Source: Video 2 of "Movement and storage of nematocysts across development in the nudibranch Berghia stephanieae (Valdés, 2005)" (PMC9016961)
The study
This sea slug eats the anemone Exaiptasia diaphana and keeps the anemone's stinging organelles (nematocysts) in a sac, the cnidosac, at the tip of each finger-like outgrowth (ceras). A short channel links the cnidosac to a branch of the digestive gland. The authors describe how the cnidosac develops and ask where nematocysts are selected over other food particles.

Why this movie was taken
Juveniles are transparent enough to watch food inside a living animal. An unrelaxed juvenile was given anemone tentacle pieces and, once eating, gently pressed under a coverslip. Transmitted-light colour video, 20X objective, single view; no fluorescent marker is described. Brown colour in the digestive gland comes mainly from the anemone's symbiotic algae (dinoflagellates). The printed clock runs from 0.20 to 26.60 s, about 0.2 s per frame; no scale bar is visible.

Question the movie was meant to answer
During feeding, what do the digestive gland, the cnidosac and the channel between them do, and do nematocysts change position, where and how fast?

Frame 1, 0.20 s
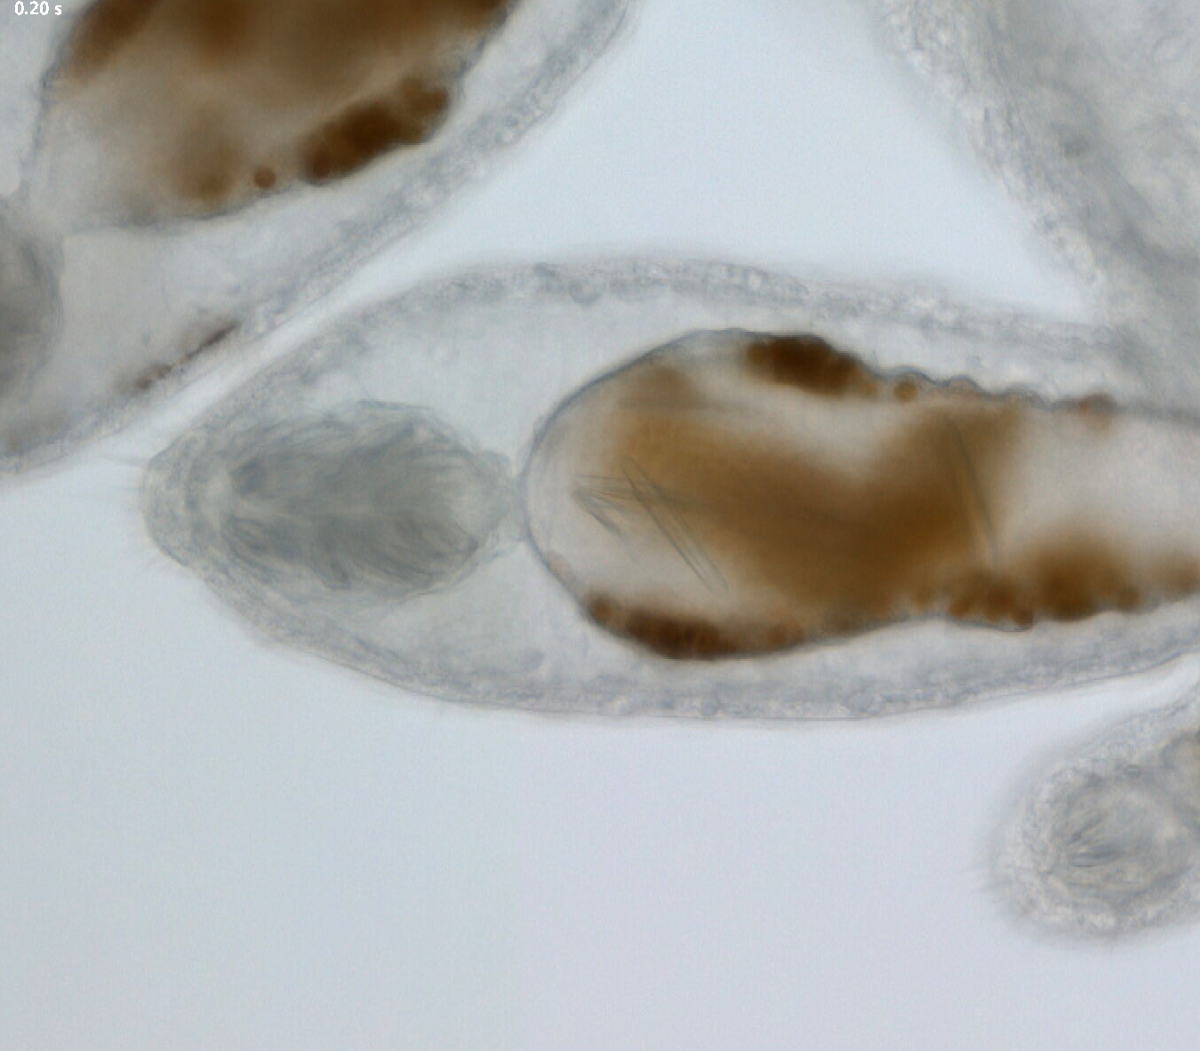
This is one ceras of a juvenile *Berghia*, a finger-like outgrowth in which a blind branch of the digestive gland ends just short of the cnidosac. In aeolid slugs generally, muscle contraction and cilia are thought to move food through the gland. Some nematocysts escape digestion, pass through the channel and are engulfed by cnidosac cells (cnidophages), which store them for defence. The movie can test whether sorting begins in the gland, at the channel or only after entry, by showing what reaches the channel and what passes.

The ceras is already well stocked and its gland is full of food. The cnidosac at the tip is densely packed with slender capsules, many lying roughly along its long axis, and shows none of the gland's brown colour. The gland holds diffuse brown, algae-rich material, while darker rounded clumps along its wall are probably digestive cells loaded with algae. Several needle-like capsules, most likely nematocysts, lie within the gland, mostly near its distal end, with another farther back. The gland's end is broadly rounded, its wall scalloped farther back, perhaps from partial contraction. It meets the cnidosac at a very narrow neck, where no capsule is visibly passing; one frame cannot show whether the channel is closed.

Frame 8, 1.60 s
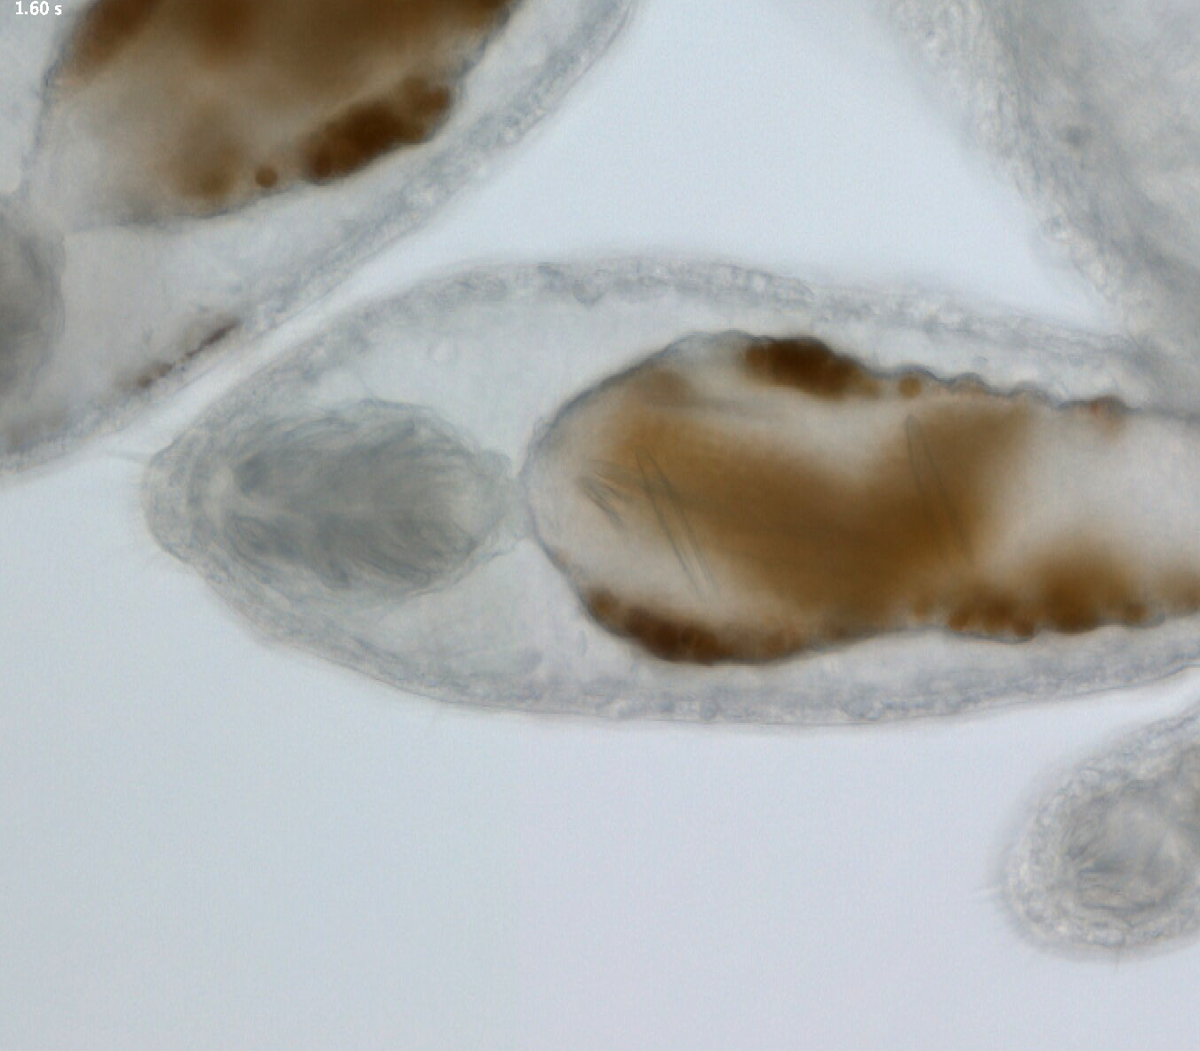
The gland is moving its contents back and forth inside the lumen, without yet pushing anything into the cnidosac. The nematocyst lying farther back drifts toward the ceras tip while tilting more upright, covering about half its visible length by 1.4 s. It then swings back toward the base within roughly 0.2 s. The nearby algae-rich mass and the clumps along the wall hardly shift, so the capsule moves relative to them and is not simply carried along with the ceras.

The reversal coincides with a slight flattening and crumpling of the gland's rounded distal end. Muscle in the wall is probably starting to shorten there and driving fluid backward, while the slower drift before it could reflect cilia or gentle flow. Slight movement of the animal, seen in the adjacent body and ceras, may also contribute. The capsules nearest the neck turn a little but stay in the gland. None visibly enters the channel, and the cnidosac's packing is unchanged, so being close to the neck has not been enough for entry.

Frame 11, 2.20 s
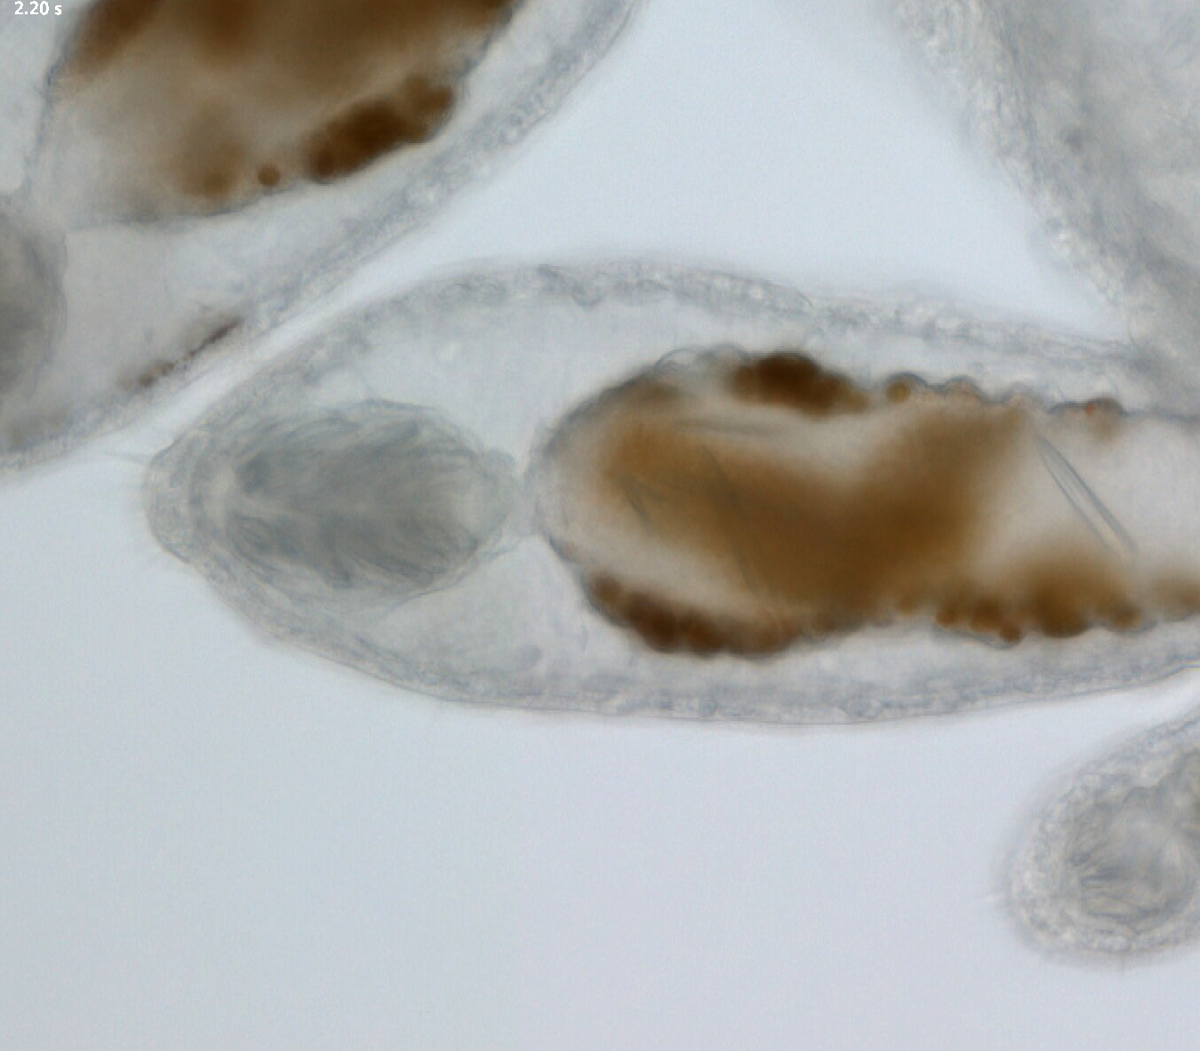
The distal gland is contracting around its contents and driving them toward the ceras base. Its wall draws inward and buckles into folds, pulling the algae-loaded clumps with it, while the outer outline of the ceras barely changes. This favours shortening of muscle in the gland wall over whole-animal movement or squeezing by the body wall.

The nematocyst farther back travels about one visible capsule length baseward in 0.6 s and emerges from the algae-rich material into clearer lumen. Capsules near the neck also retreat, but by less than half that distance. Such a gradient is expected when a sac closed at its tip shrinks: displaced fluid adds up toward the open base. The diffuse algal mass shifts little, perhaps because it is cohesive or lies outside the fastest flow.

The cnidosac keeps its shape and packing, and no capsule visibly enters the neck. The channel is therefore probably closed or too resistant, making this stroke one of mixing or backflow rather than delivery.

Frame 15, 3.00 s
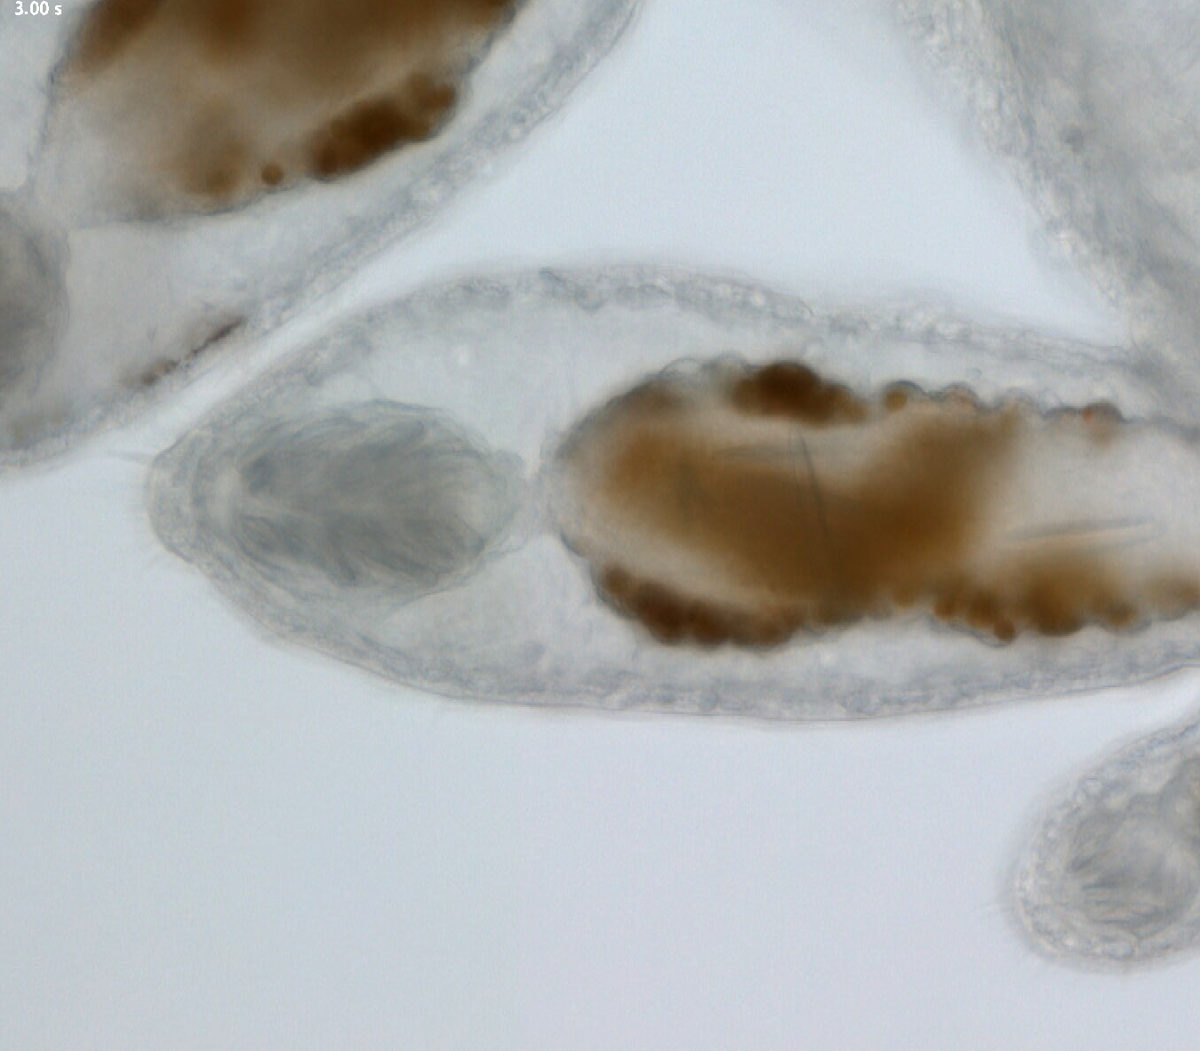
The distal gland keeps contracting and backflow continues, now with its blind end pulling away from the cnidosac. Its rounded end retreats and the opposing walls draw slightly closer, which suggests that muscle is shortening the sac both lengthwise and around its circumference. The gap at the neck widens while the cnidosac barely moves, so the connecting channel is probably being stretched rather than opened.

The nematocyst farther back slides steadily baseward and leaves the view by 2.8 s. The nearly horizontal capsules now in the clearer lumen are therefore different ones, coming into view beside the algal mass from about 2.6 s, perhaps from another depth. Near the neck, one long capsule shifts roughly half its length baseward and turns more upright, as expected in uneven flow. The algal mass again stays largely in place, so thin capsules and cohesive food are moving separately within the gland. That separation need not be selection: these capsules are moving away from the cnidosac, and none visibly enters it.

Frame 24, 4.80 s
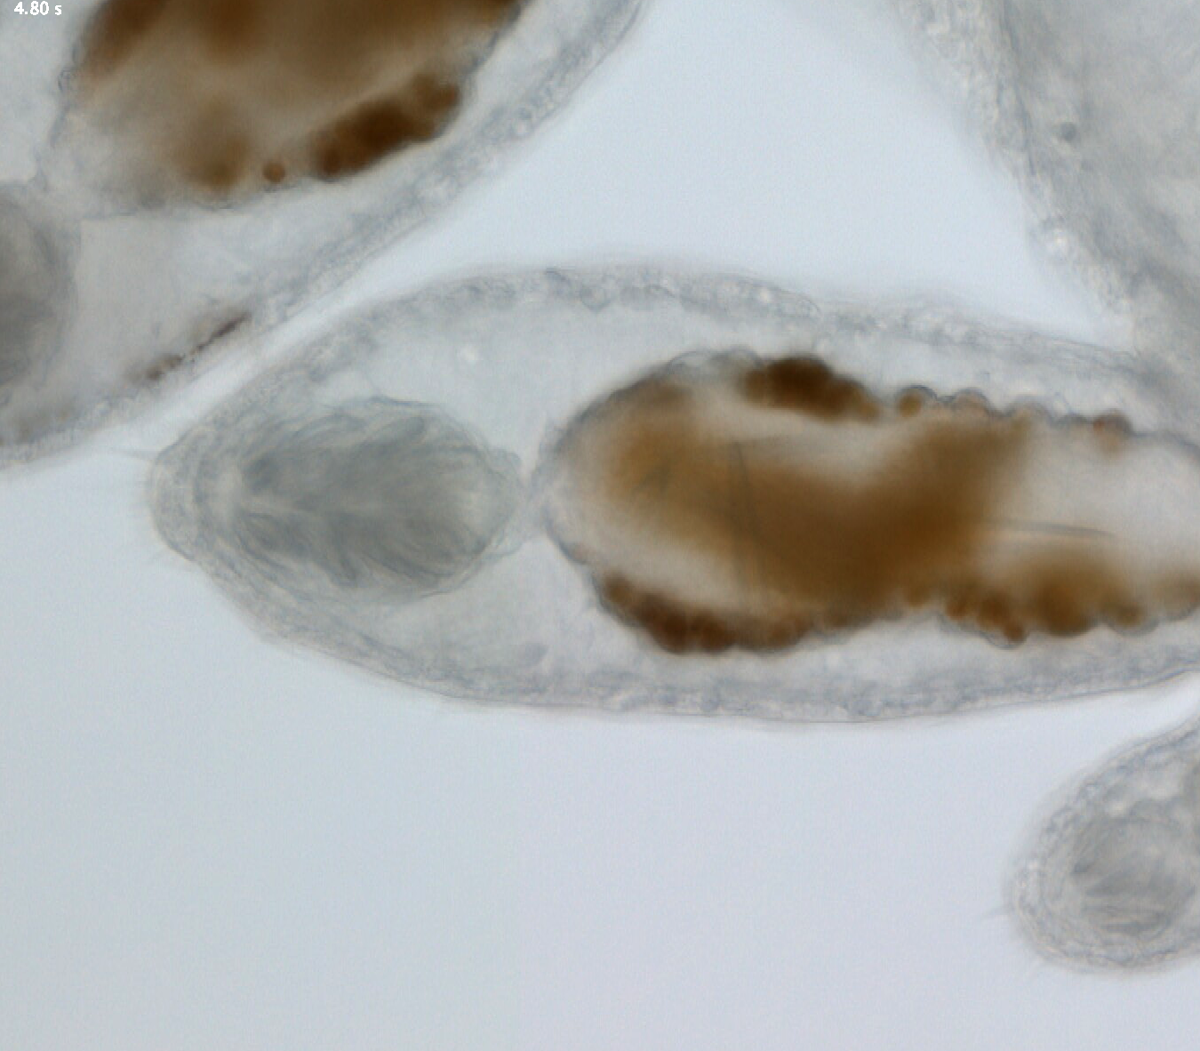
The distal gland pauses and then relaxes, and the flow inside it turns back toward the ceras tip. The long capsule beside the algal mass hardly moves until about 3.8 s, then travels roughly half its visible length tipward by 4.8 s, becoming more upright. Capsules nearer the blind end move the same way but less, and the nearly horizontal ones farther back also shift tipward while rotating. This mirrors the earlier gradient, as expected if a closed sac is refilling from its open base.

The wall supports this: opposite sides move slightly apart, the rounded end edges back toward the cnidosac, and clear space widens beside the algal mass. Elastic recoil, or fluid pushed in by contraction nearer the base, could drive this return; cilia may contribute. The return is slower than the initial backflow, suggesting passive refilling rather than a forceful delivery stroke. No capsule visibly enters the neck, and the cnidosac's packing is unchanged.

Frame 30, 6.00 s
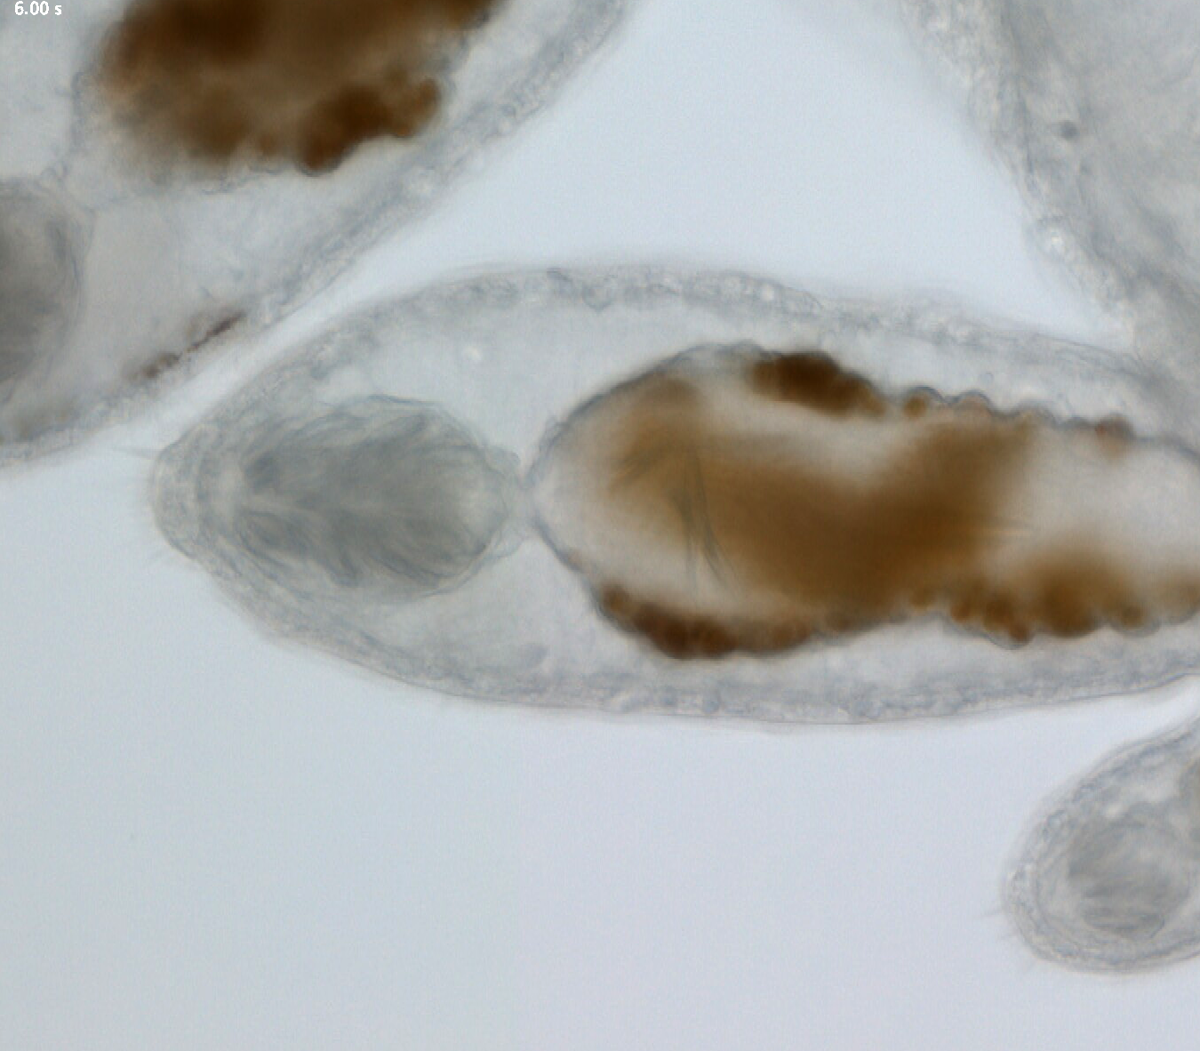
The distal gland keeps refilling and extends back toward the cnidosac, so the neck shortens again. The gland's blind end advances and tapers toward the neck, its wall smooths, and clear fluid collects just inside it. The long capsule moves about a third of its visible length tipward, with a second capsule now crossing beside it. The nearly horizontal capsule farther back also moves tipward and fades into the algal mass, which itself barely shifts. Fluid and slender capsules are therefore still moving more freely than cohesive food.

Meanwhile, the gland in the neighbouring ceras does the opposite: its end pulls away from its own cnidosac, and its wall clumps bunch together. Opposite phases in adjacent cerata suggest that each gland branch contracts locally. Because the branches join a shared digestive system, fluid expelled by one might help fill another, though that connection is out of view.

Even with the gland's end drawn up close to the neck, no capsule visibly enters, and the cnidosac's packing is unchanged. Refilling alone apparently does not open the channel.

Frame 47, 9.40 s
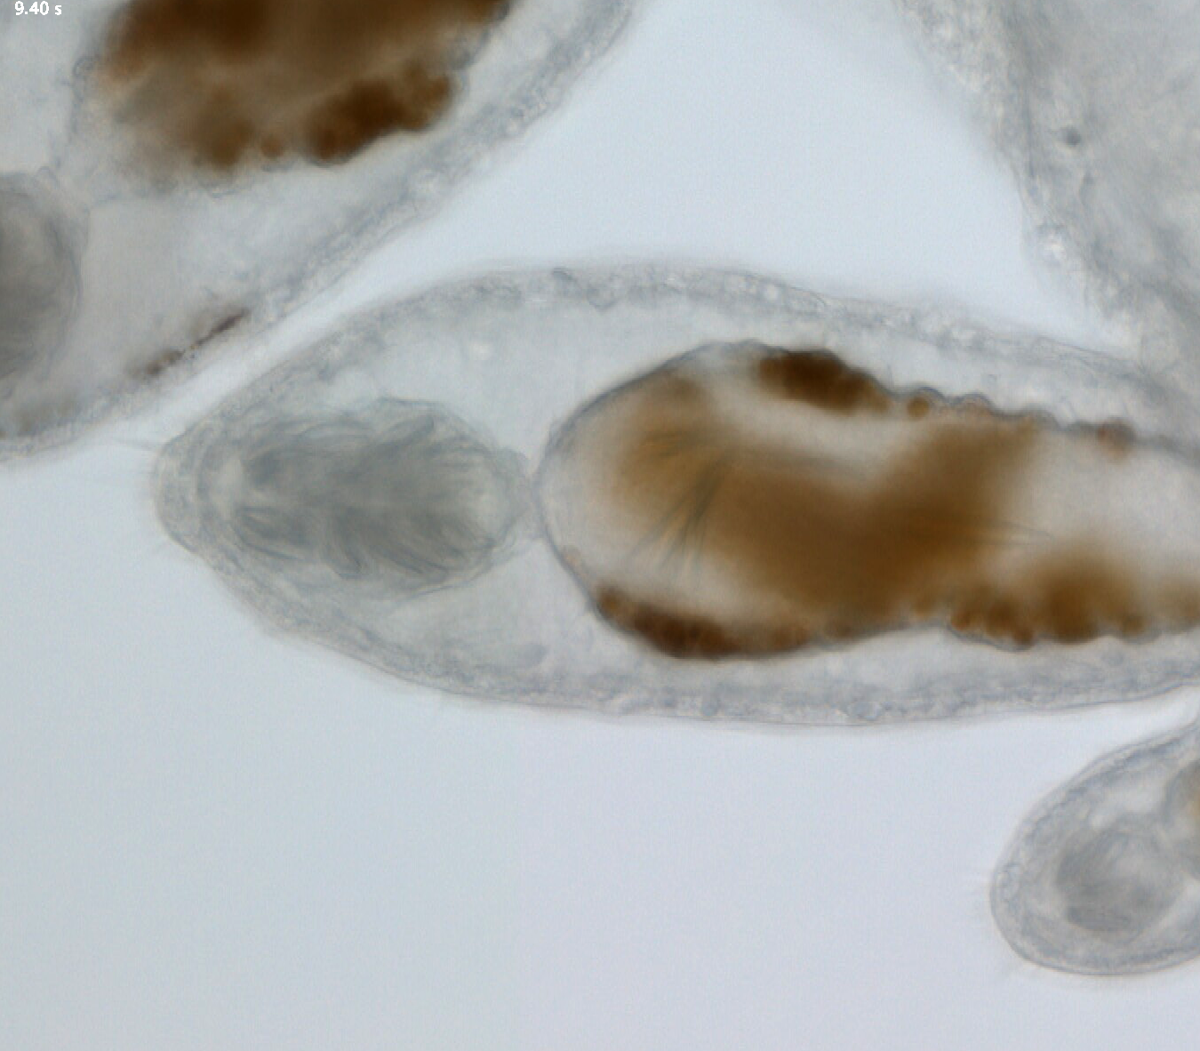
The distal gland is now nearly still, yet its nematocysts keep turning, so the refilling stroke has given way to slow local stirring. From about 7 s the long capsules near the blind end swing their lower ends toward the cnidosac. By 9.4 s they form a slanted fan, tilted perhaps 40° from where they began, with little net advance. The gland wall and the cohesive algal mass barely shift, so bulk contraction is unlikely to be turning them. A weak eddy, from cilia or residual flow, is more plausible, possibly with the capsules' other ends held in the algal material.

Late in the interval the gland's end becomes blunter and draws back slightly. The cnidosac's base moves the same way and stays close against it, suggesting that the neck is transmitting a gentle pull. No capsule visibly enters, and the cnidosac's packing shows no clear addition. The capsules are being reoriented in the gland without being delivered; whether this helps align them with the channel remains unproven.

